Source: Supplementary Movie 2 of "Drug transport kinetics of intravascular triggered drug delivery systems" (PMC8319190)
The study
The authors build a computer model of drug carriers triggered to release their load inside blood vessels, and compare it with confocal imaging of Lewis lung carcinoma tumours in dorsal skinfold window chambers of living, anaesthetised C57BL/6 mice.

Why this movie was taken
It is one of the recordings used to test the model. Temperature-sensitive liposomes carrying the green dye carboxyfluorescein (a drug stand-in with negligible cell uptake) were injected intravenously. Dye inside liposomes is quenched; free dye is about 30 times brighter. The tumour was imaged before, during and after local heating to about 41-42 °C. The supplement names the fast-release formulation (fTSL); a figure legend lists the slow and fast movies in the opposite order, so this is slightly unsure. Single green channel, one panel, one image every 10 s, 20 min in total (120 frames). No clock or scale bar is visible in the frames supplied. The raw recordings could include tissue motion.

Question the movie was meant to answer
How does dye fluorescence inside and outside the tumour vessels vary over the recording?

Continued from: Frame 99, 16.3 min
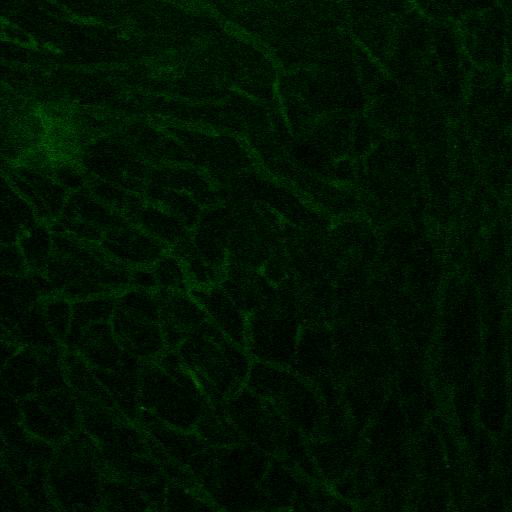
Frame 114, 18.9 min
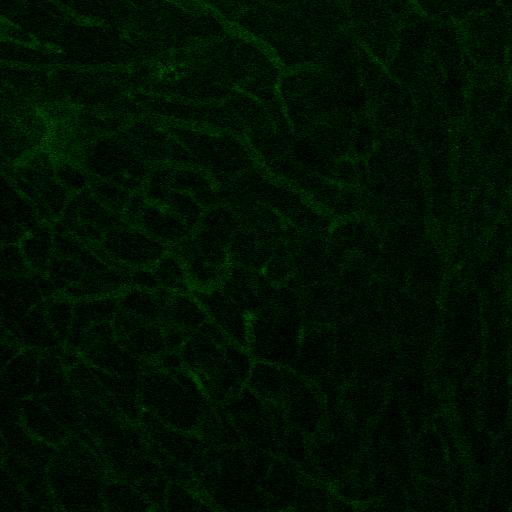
The tumour has reached a slow clearance tail: most perfused lumens hold faint carboxyfluorescein, the field loses only about a tenth over 2.6 min, and no lumen network brightens in a way that suggests renewed release. Dye still circulating, plus any left in intact liposomes, would sustain this glow.

The main loss is in the diffuse patch, whose haze drops by about a quarter yet stays about twice as bright as the island beside it. The streak and side limbs inside it fade almost as much, and by 18.9 min they form a branched vessel junction continuous with the capillaries below. Leaked dye exchanging with those vessels would decline nearly in step with them like this, but a slowly flushed junction would too.

A cluster of stationary specks beside the thin upper vessel grows more distinct while its neighbours hold steady. Liposomes lodged at the vessel wall or taken up by resident phagocytes are possible, since the free dye itself hardly enters cells; coming into focus could also explain it.

The arched capillary and the diagonal one below the patch alternate in clarity, and the upper curved vessel's side branch becomes clearer, so tissue is still moving, possibly with breathing. Most islands remain darker than their capillaries but brighter than before release, so some leaked dye probably persists.

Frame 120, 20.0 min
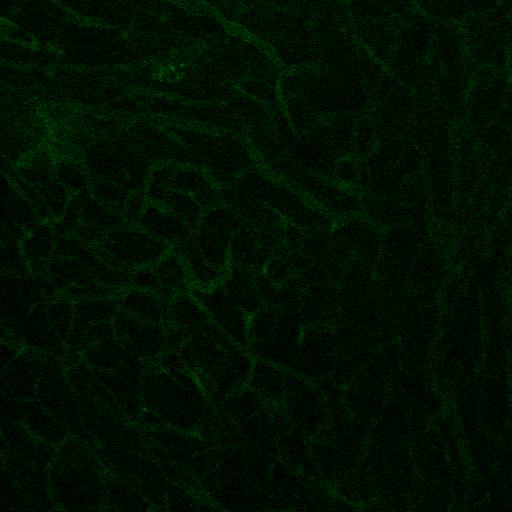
The tumour stays in its slow clearance tail: the capillaries and flank vessels still carry faint carboxyfluorescein at 20.0 min, with only about 5% lost from the field over the last minute and no renewed release. Circulating free dye and dye still inside liposomes could both sustain this glow, and one channel cannot separate them.

The diffuse patch keeps dimming slightly, and the branched streak within it fades in step with the haze. Leaked dye in exchange with those vessels, a slowly flushed junction and a small focus shift all remain possible.

Nearby, the angular capillary loop and the U-shaped vessel become somewhat better defined, with flicker between images, as moving tissue would produce. Most islands remain darker than the lumens bordering them, but they have not returned to baseline: the tissue is about ten times brighter than before release, whereas lumens are only about two to four times brighter. It is also about half as bright again as it was during the rise, when lumens were equally bright. The recording therefore ends with a low, widespread residue that probably includes leaked dye, with out-of-focus vessels contributing part of the glow.

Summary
The tumour's winding vessels carry liposomes holding quenched carboxyfluorescein. Heat near the membrane transition should free dye into plasma, where loss to tissue, outflow and clearance compete with release and recirculation. Until about 1.4 min, faint lumens indicate mostly retained dye. From 1.6 min lumens brighten network-wide, ever more slowly, to a plateau at 8.4-8.6 min. Plasma crosses a mouse tumour segment in about 4 s (PMC9856714), so this slow climb suggests continuing release with warming, recirculating dye and gradual filling of the tissue. The islands between vessels brighten too, slightly lagging the lumens.

From 8.8 min dye falls. At first the tissue also moves through the optical section, so many vessels disappear selectively while others emerge, but islands and vessels that keep their shape dim as well. Loss then exceeds release, with a half-time near 1 min in most regions, slowing to a tail by about 16 min. By 20.0 min, the U-shaped vessel and the long vessel's winding continuation are visible again, faintly dye-filled, which argues against permanent heat-induced collapse. Heating times are not shown, so linking these phases to warming and cooling is inference.

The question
The movie answers this largely. Inside vessels, fluorescence starts very low (0.0 min), rises from about 1.6 min (4.0 min), is highest near 8.6 min, and falls to a faint tail (10.0, 20.0 min) two to four times above baseline. Clipped lumens near the peak and depth movement prevent an exact peak or single-vessel rates.

Outside vessels, tissue rises and falls with the lumens, usually staying below them, but with a lag: at equal lumen brightness, tissue is brighter during the fall than during the rise, and at 20.0 min it is still about ten times its baseline. Extravasation with gradual return to blood fits best, although out-of-focus vessels and changed depth add some of this light. A patch beside the long vessel's branch point lags most, outshining adjoining lumen at 11.1 min.

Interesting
1. The diffuse patch clears with a half-time near 2.5 min, against about 1 min for most other islands, while its border softens and it slowly shrinks around a branched vessel. A pool of leaked dye fits this best; a slowly flushed vessel junction is possible. Confidence: high that it lags, moderate on cause. A co-injected large plasma tracer with z-stacks would separate these: leaked dye should lie outside the tracer.

2. Far-flank vessels are dimmer but gain by a similar proportion to the winding capillaries until about 5.3 min; then the winding bed slows while the flank keeps climbing. Recirculating dye, later warming, differing flow or a depth shift could explain this. Confidence: moderate for the difference, low for cause. Labelled red cells for flow, local thermometry and z-stacks would test it.

3. The tissue shifts in depth twice: in the minute or so before dye rises, and again just as dye begins to fall at 8.8 min, partly returning from 14.9 min. Heating and cooling could reversibly swell tissue, move the chamber or change vessel tone, and this timing supports a thermal link, but animal movement could coincide. Confidence: high for depth change, low to moderate for a thermal cause. Repeated volumetric imaging with a constant vessel label, comparing heated and unheated animals with temperature logged, would test it.

